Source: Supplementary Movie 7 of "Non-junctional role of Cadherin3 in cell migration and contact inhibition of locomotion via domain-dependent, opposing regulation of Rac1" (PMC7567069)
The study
The authors take mesendoderm cells from gastrula-stage (stage 11.5) Xenopus laevis embryos, plate them singly on fibronectin-coated glass in low calcium and magnesium medium, and film how they migrate and behave when they meet. They test what Cadherin3 and the small GTPase Rac1 do in this, using truncated forms of Cadherin3.

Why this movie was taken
It is the wild-type case, for comparison with cells expressing truncated Cadherin3. Cells carry a membrane-targeted Raichu-Rac FRET biosensor. The pseudocolour shows the YFP/CFP ratio, a readout of Rac1 activity, not the amount of protein; the colour key is not printed in the frames, but the scale appears to run from blue (low) to red (high). Single panel, confocal, 63x lens, one frame every 15 s, clock printed from 0 to 13 min. Scale bar 20 µm. Other cells are partly visible at the frame edges.

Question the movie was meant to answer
Where in the migrating cell is Rac1 activity high or low before, during and after it meets another cell, and how does the cell move over that time?

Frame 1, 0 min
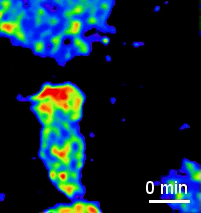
These are mesendoderm cells, which in the gastrula crawl as a cohesive sheet over a fibronectin matrix. Here they are plated singly, so each must set its own front and rear. In crawling cells generally, active Rac1 drives branched actin assembly through WAVE and Arp2/3, pushing out lamellipodia that integrins anchor to fibronectin. Cadherin3 joins these cells to one another, and cadherin contacts can locally change Rac1 activity and redirect protrusion. The Raichu-Rac ratio reports where Rac1 is active at the membrane, so the movie asks how that pattern and the cell's path change around a contact.

The central cell already looks polarized: it is nearly 60 µm long, with a broad head that holds the largest zone of high Rac1 activity and a body tapering to a narrow tail. The head is probably the leading end, though one frame cannot show movement. It faces a larger neighbour across a gap of roughly 10 µm, so these two have not visibly met. Polarity is not absolute, since smaller Rac1-active patches dot the body and tail, and the tail lies very close to, perhaps touching, another cell. The neighbour ahead has mostly low Rac1 activity with scattered patches. The low-ratio rim around each cell may partly reflect weak signal at thin edges.

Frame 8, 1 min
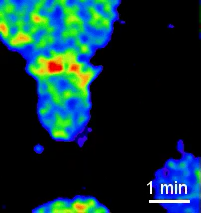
The central cell crawls head first into its neighbour and makes contact, confirming that the Rac1-rich end was the front. Its front crosses the remaining gap while its tail pulls forward nearly 30 µm, clearing the cell behind and shortening the body to about 43 µm. This fits Rac1-driven protrusion at the front, with actomyosin probably retracting the rear as fibronectin adhesions release. Contact starts narrow and widens across the head, as would be expected if cadherin bonds were spreading, though Cadherin3 is not labelled here. The tail then slows markedly, so the meeting may already be braking the cell.

Rac1 activity has not yet collapsed at contact. It shrinks from a broad cap to a band along the meeting zone, strong first at the head's corners and later also in the middle, while the strongest body and tail patches fade. A small spike now projects beside the junction. Because the cells' edges merge, some band signal could come from overlapping membranes.

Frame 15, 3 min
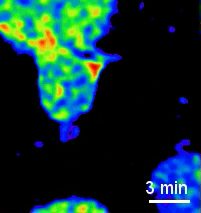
The contact is reorganising the cell's front: Rac1 activity has not switched off but has split into two zones. The band across the head breaks up, and activity in its middle falls. The larger zone shifts about 11 µm toward the neighbour as that flank's notch smooths out. The neighbour's own free edge beside it hardly moves, so the head is probably sliding over or under the neighbour. Membrane overlap hides whose signal this is.

On the opposite flank, the head's free corner becomes a compact Rac1 hotspot. A small gap opens between this corner and the neighbour, then narrows. The spike there lengthens and swings from the neighbour toward open substrate. Rac1 activity runs along most of its length between about 2 and 3 min, then draws back to its base, leaving the outer part low. The cell may be starting to redirect protrusion to contact-free membrane.

The rear body advances only about 10 µm in two minutes, much slower than before contact, leaving a thin, low-Rac1 tail, probably still held by fibronectin adhesions.

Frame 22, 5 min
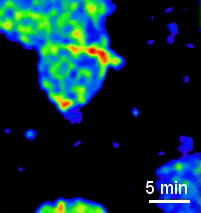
The cell is shifting Rac1 activity from the first active flank of the contact to the head's free corner, and the switch is abrupt. The corner hotspot first fades until, just after 4 min, the first zone is clearly the stronger. Within about 30 s the corner flares, then broadens and spreads inward along the junction as the first zone fades. The low-Rac1 spike there gives way to a short, thicker protrusion that becomes Rac1-active after the corner does. This strengthens the idea of redirected protrusion, probably through Rac1-driven branched actin, but the tip gains almost no ground. The corner gap closes, briefly reopens and seals again, so adhesion there is still being remodelled. A separate Rac1 spot appears about 7 µm beyond the junction, apparently within the neighbour.

From about 4 min a rear Rac1 patch persists and strengthens as the body tapers and its low-Rac1 tail shortens. The tail tip advances roughly 9 µm, but no new rear protrusion is evident. The cell may be starting to repolarize away from contact; alternatively, retraction could be bunching membrane or remodelling adhesions there.

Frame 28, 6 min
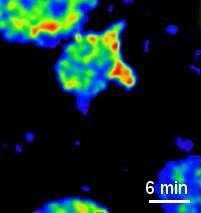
The contact is narrowing as the central cell builds a new front on its contact-free flank, behaviour consistent with contact inhibition of locomotion. Its Rac1-active corner first strengthens into an arc running along the junction, then becomes two protrusions. One extends past the withdrawing neighbour; the other pushes into open substrate, its tip ending about 12 µm from the earlier one. High Rac1 links their bases, probably driving branched actin there.

The neighbour's edge on this flank draws back about 10 µm, and the central cell's body shifts away from the other end of the junction, leaving a bridge only about 7 µm wide. The Rac1-active spot on the neighbour's side of the arc stays almost in place while the neighbour's edge recedes to it, so it comes to lie in the bridge. There it stretches briefly into a strand, then shortens, suggesting a tether under tension. New protrusive traction plus the neighbour's retraction could pull cadherin bonds apart.

The trailing flank shifts about 8 µm sideways, so the body is now following the new front. The rear Rac1 patch spreads and weakens, arguing against the rear repolarization I suggested earlier.

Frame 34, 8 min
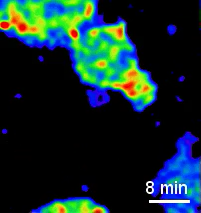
The central cell is committing to one new front, but its contact with the neighbour broadens again behind it. The two flank protrusions compete: Rac1 activity at the one beside the neighbour peaks near 7 min, then shrinks as its spike shortens, while the open-substrate protrusion broadens and gains roughly 10 µm. Rac1 activity first concentrates at this protrusion's base behind a low-ratio fringe, then spreads into it. The fringe may have advanced before Rac1 switched on, or been too thin to read.

The body shifts about 8 µm the same way, and the old tail is reduced to a faint, ragged patch dragged sideways, so the original axis is being dismantled.

The neighbour's edge readvances about 6 µm beside the bridge and closes the gaps there, so the connection widens from about 7 to over 20 µm. Part of this may be overlap rather than renewed adhesion. The Rac1 hotspot in the bridge intensifies and stays nearly fixed as the body moves on, stretching the cell. Surviving cadherin adhesions probably anchor it. In neural crest collisions, tension across such a contact builds before the cells part [PMC5988567].

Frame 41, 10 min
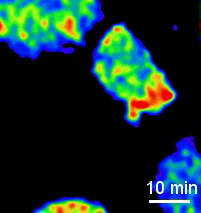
The central cell breaks its last visible link with the neighbour and becomes a free cell polarized away from the collision, completing a response consistent with contact inhibition of locomotion. The broad connection thins to a faint strand within about a minute and is gone by 9.5 min, leaving a gap of roughly 5 µm by 10 min. The Rac1 hotspot is left on the neighbour's corner, so it was mainly that cell's activity; it then dims, and by 10 min the strongest signal has moved inward from the corner. The neighbour shows no obvious recoil.

The new front spreads into several lobes. Relative to the cell body, its Rac1 activity rises from about 8 min and is already high at 9 min, before the link fails, then stays high across a broad fan whose far corner gains about 10 µm. The apparent jump as the link fails is partly a rise in ratio shared by the other cells in view. Front activity is therefore more likely to help pull the link apart than to result from its release. The old tail is absorbed. The losing protrusion beside the neighbour barely moves and rounds into the new rear; its residual Rac1 patch weakens after separation.

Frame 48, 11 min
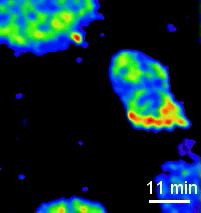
The free cell consolidates its new polarity and moves as a unit, as the rear catches up with the front. The broad fan first divides into separate lobes, and its former far corner dwindles to thin, low-Rac1 spikes. The cleft between the two main lobes then fills, leaving a nearly continuous Rac1 band along the leading edge. Rac1-driven branched actin is probably joining competing protrusions into one lamella.

The rear advances roughly 13 µm, mostly in the last minute, while the front gains less and the body shortens. Its pointed end rounds up, probably as fibronectin adhesions release and actomyosin contracts. A Rac1 spot flares there briefly during retraction, then fades without making a protrusion, so it probably reflects membrane bunching or adhesion turnover.

The gap from the old neighbour widens from about 5 to 13 µm. That cell's contact-corner hotspot almost disappears just after 10 min, then flares again at nearly the same point and lasts about a minute without any visible contact. The neighbour neither pursues nor clearly retreats, so the response is asymmetric. The new front now nears another, low-Rac1 cell without visibly touching it.

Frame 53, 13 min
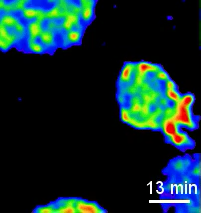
The free cell is narrowing its front again, concentrating Rac1 activity on one side of its leading edge. The band breaks up: its far end fades to a small corner patch and that edge stops advancing, while the opposite end sharpens into three prongs, then two stout, strongly Rac1-active protrusions with low-ratio fringes. The joined lamella I described was therefore short-lived. Rac1-driven actin feedback probably favours the winning lobes.

The rear comes forward roughly 6 µm and the body rounds up. Small Rac1 spots strengthen along the rear and flank without protrusions, so they may reflect membrane folding or adhesion turnover.

One protrusion grows toward the low-Rac1 cell, whose thin process nearly meets the front at about 12 min and then appears to touch the protrusion. No broad junction forms, and at the end only 1 to 2 µm separates the protrusion's fringe from that cell's body. The old neighbour's corner hotspot is gone by 12 min, with only moderate activity returning there. Because it outlasted the link by more than two minutes and flickered in that time, contact alone does not explain it.

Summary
Mesendoderm cells crawl on fibronectin by concentrating Rac1 activity, and probably branched actin assembly, at a front while the rear retracts. At 0 min the central cell has a Rac1-rich head and a narrow tail. By about 1 min it has crawled head first into its neighbour. By 3 min Rac1 activity has split between one flank of the contact and the head's free corner, and the tail's advance has slowed. Only after 4 min does the corner clearly win. It grows into two protrusions by 6 min, as the neighbour's edge draws back about 10 µm, and the one facing open substrate wins by about 8 min. The junction narrows to a 7 µm bridge, broadens again as the neighbour readvances, then thins and breaks by 9.5 min, about 9 min after first contact. By 10 min the cell is free, with a broad Rac1-active front pointing away. It then advances as its rear follows, and by 13 min Rac1 is focused in two stout protrusions beside another cell. The cell's path turns by well over 90 degrees, consistent with contact inhibition of locomotion.

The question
Before contact, Rac1 activity is highest in the leading head and patchy behind (0 min). During contact it first bands along the meeting zone, then splits to one flank and the free corner (3 min), then concentrates at that corner, along the adjoining junction and in new flank protrusions (5 and 6 min). Activity at the new front is already high relative to the body before the link breaks. After separation it stays high there, with small patches at the rear and flanks (10 and 13 min). The cell runs into its neighbour, slows, turns and migrates away. The movie answers clearly for this one cell's pattern and path. It answers only partly for the junction itself, where membranes overlap, and it cannot show that Cadherin3 or Rac1 causes the turn.

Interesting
First, the cell repolarizes from its flank; the old tail never becomes a front. In neural crest, N-cadherin contact lowers Rac1 locally and raises it at the free edge [PMC2913244]. Here the junction keeps patches of high Rac1 for minutes, so any suppression is partial or slow. I am fairly sure of the pattern, unsure of the mechanism. Activating Rac1 with light at the tail during contact would test whether the tail can compete.

Second, a Rac1 hotspot forms in the neighbour beside the junction at about 4.5 min, comes to lie at the bridge and stays almost in place. It fades after the link breaks, flares again with no contact, and is gone by 12 min. Junctional tension or cadherin signalling might start it, but cannot alone explain the later flare; my confidence is low. Cutting the bridge by laser while imaging Rac1 and labelled Cadherin3 would help.

Third, spikes and fringes with low Rac1 ratio sometimes precede Rac1-active protrusions. Rac1 might stabilize extensions begun by other actin regulators such as Cdc42 or formins. My confidence is low, since thin edges give weak signal. Imaging actin with the biosensor, at higher signal, and inhibiting each regulator would test it.

